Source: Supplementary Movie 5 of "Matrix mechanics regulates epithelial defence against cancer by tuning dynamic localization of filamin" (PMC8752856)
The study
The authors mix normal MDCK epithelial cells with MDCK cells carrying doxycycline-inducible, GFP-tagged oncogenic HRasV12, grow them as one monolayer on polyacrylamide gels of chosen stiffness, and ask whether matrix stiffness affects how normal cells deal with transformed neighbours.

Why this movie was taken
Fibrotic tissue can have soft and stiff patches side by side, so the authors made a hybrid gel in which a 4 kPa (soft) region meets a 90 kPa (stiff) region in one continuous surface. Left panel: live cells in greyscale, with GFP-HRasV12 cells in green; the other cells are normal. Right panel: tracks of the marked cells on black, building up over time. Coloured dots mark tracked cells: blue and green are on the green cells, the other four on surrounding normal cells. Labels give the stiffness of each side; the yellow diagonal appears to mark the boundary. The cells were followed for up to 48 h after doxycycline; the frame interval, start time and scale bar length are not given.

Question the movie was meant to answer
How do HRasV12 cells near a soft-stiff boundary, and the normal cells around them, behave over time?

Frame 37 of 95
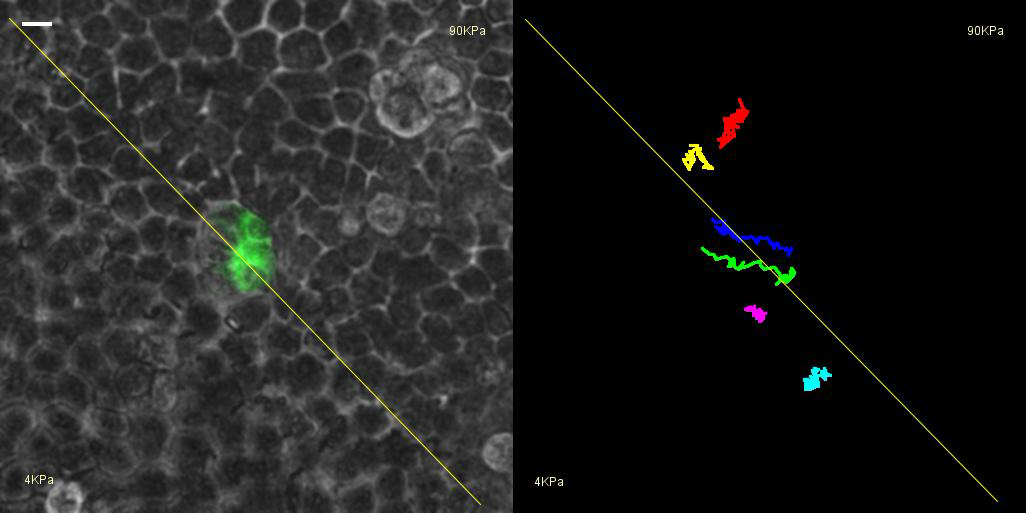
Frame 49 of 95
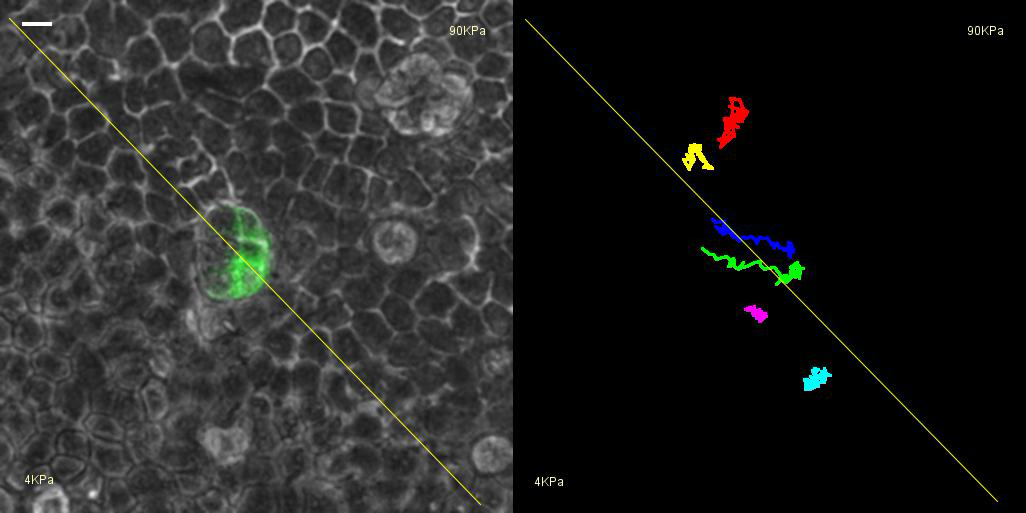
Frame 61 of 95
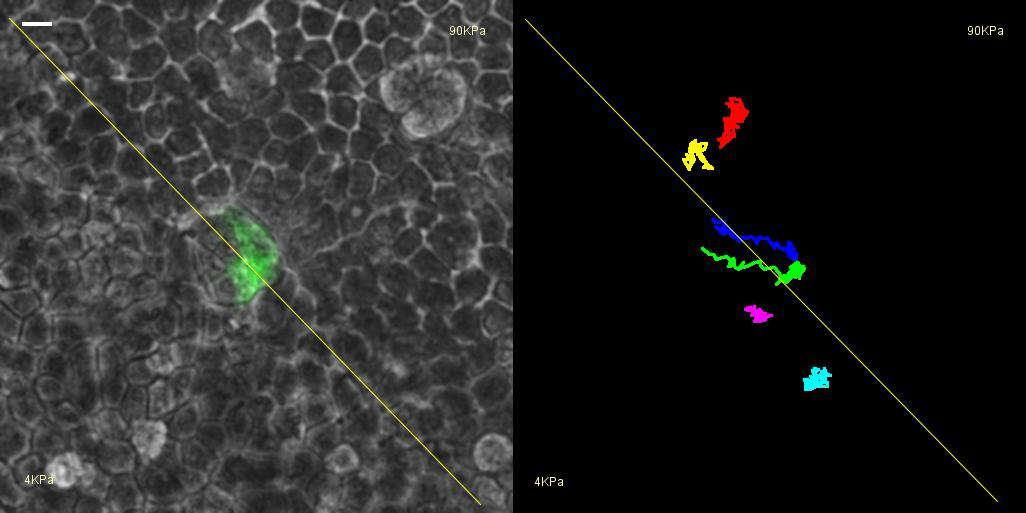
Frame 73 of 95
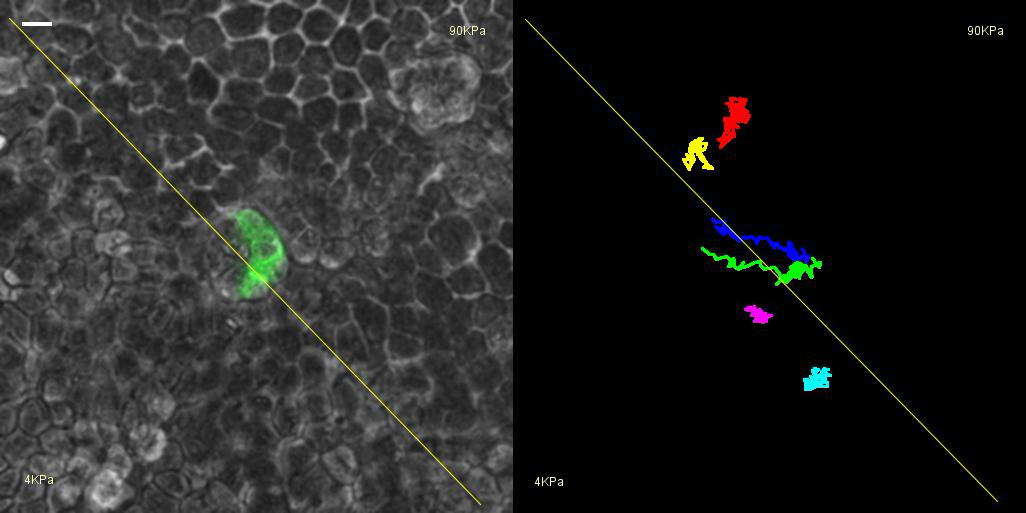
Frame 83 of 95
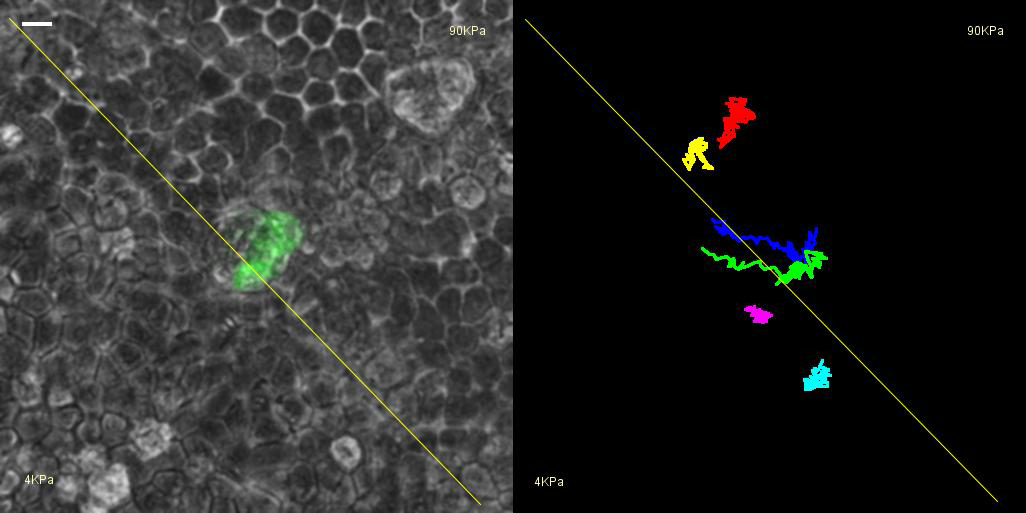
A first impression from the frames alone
Clone stays split into a GFP-rich stiff-facing crescent and a GFP-poor rounded compartment facing soft matrix. Seen: from about frame 37 one curved outline encloses both a bright GFP crescent and a granular, GFP-poor area. The arrangement recurs at frames 49, 61, 73 and 95, and the poor area faces soft matrix for most of the movie. Known: membrane-tagged HRas should mark the whole periphery of each expressing cell, and normal cells of this size are not seen nearby. Inference: the dim area could be low-expressing HRasV12 cells sorted to the rear, a fluid-filled lumen or blister, a trapped normal cell, or a raised region out of focus. If polarity follows stiffness, the step could be organising the clone internally, which the background does not mention.

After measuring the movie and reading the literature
Cancer-gene cell clump stays bright on one side
In the one clump filmed, cells carrying a cancer gene formed a rounded body that stayed bright on one side and dim on the other, but what the dim part is, and whether the change in surface stiffness caused it, cannot be told from this movie.

The tests that would identify the dim part (confocal depth, nuclei, normal-cell and lumen markers) or link it to stiffness (many clones, several step orientations) cannot be run on this movie. What follows is one clone.

The authors put HRasV12 MDCK cells on a soft-stiff boundary and reported that mutants moved to the stiff side and stayed in the monolayer. The first reader noticed that the clone looks divided.

The division is real in the pixels: 1 of 1 clone, 10 of 10 measured frames from 36 to 95. The clone rounds into one outlined body, a third to a half of which is GFP-poor; GFP is 3-14 units on the left and 42-75 on the right. Outlines were hand-fitted and the green display is clipped to zero, so dim GFP may be hidden. At frames 57-85 the crescent's inner edge is nearly as sharp as its outer edge, but it is longer in 7 of 8 sampled frames and clearly blurrier at other times. Blur is therefore weakened, not excluded.

The dim part has cell-like granular texture, round bodies and occasional faint GFP, which favours dim or unlabelled cells. A bright slit, a concave inner edge and a partial GFP rim keep a lumen possible. The premise that nothing of this size is nearby is wrong by eye: a GFP-negative clump of roughly similar size sits at upper right from about frame 19.

The stiffness reading gets mixed evidence. For it, GFP is higher on the stiff side in 10 of 10 frames. Against it, the crescent points 35-87 degrees away from the step normal, and in frames 89-95 most of the dim part is over stiff gel. Its mean direction (-11 degrees) matches net travel (-9 degrees), but GFP defines both, and the split held through frames 36-66 when the clone was almost stalled. So neither 'faces stiff' nor 'leads the movement' is established. The single uniform-90 kPa clone in Movie 2 shows no lasting asymmetry, but was measured differently.

Supplementary Fig. 6a pictures this crescent without comment; 6b plots tracks only. Multilayer HRas aggregates are known in MDCK (PMC9138672) and MCF10A (PMC8514103). What remains new is a lasting one-sided GFP pattern in one clone at a step. A raised mixed clump is my preferred explanation, at about 45%.

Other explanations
(a) Uniformly labelled cells partly out of focus or clipped by the display, about 25%. For: black-clipped green; inner tail longer than outer in most frames and up to 29 px; dim GFP skirts around bright cells in Movie 2. Against: inner edge nearly as sharp as outer at frames 57-85; fixed side for 59 frames. (b) Lumen, cyst or blister, about 20%. For: smooth outline, concave inner edge, bright slit at frames 69-79, partial GFP rim. Against: granular texture like the GFP part. (c) Stiffness step organises the clone, about 5%. For: more GFP on the stiff side in 10 of 10 frames and direction within 90 deg of stiffward in 10 of 10; no lasting asymmetry in the one uniform-90 kPa clone (offset/R 0.01-0.07 after frame 20). Against: about 55 deg off the step normal on average; dim part mostly over stiff gel in frames 89-95; one clone. An indirect effect through durotaxis is not excluded. (d) Other, about 5%.

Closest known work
Nearest opened: PMC9138672 (passages): Ha-RasV12 MDCK form multilayer aggregates in homogeneous and mixed cultures, via Rac; same cell type and 3D clumping; no stiffness step or GFP-rich/poor split in the passages read. Left as new: only a lasting one-sided GFP pattern in one clone at a step, with unknown cause. PMC8752856 (source, opened): same clone pictured, migration reported, split not described. PMC8514103 (passages): HRasV12 MCF10A monolayers become bilayers, then 3D aggregates; uniform Ras and uniform gel. PMC8786814 (passages): theory of collective durotaxis, asymmetric velocity and stress; no Ras or expression split. PMC6548300 (not opened, abstract only): Ras cells segregate from normal cells through EphA2.

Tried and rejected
Blur: not rejected; insufficient alone at frames 57-85, possible elsewhere. Field drift: rejected; speck tracking was unreliable at frames 61-79 and not used. Direct alignment with the step normal: poor, but sign is stiffward in 10 of 10 frames. Alignment with travel: net direction agrees, but the split persists during the stall, so a leading-trailing claim was dropped. Movie 2: offset/R up to 0.17 early with changing direction, low later; it uses a GFP mask rather than a phase outline, so it could miss GFP-free compartments and is weak as a negative. Movie 1 core/rim: 0.96-1.25, no dim core, which does not support a defocused-centre effect there. Clump size at upper right was judged by eye, not measured. Seven literature searches gave no match for a split Ras clone at a step; these match title and abstract words only.

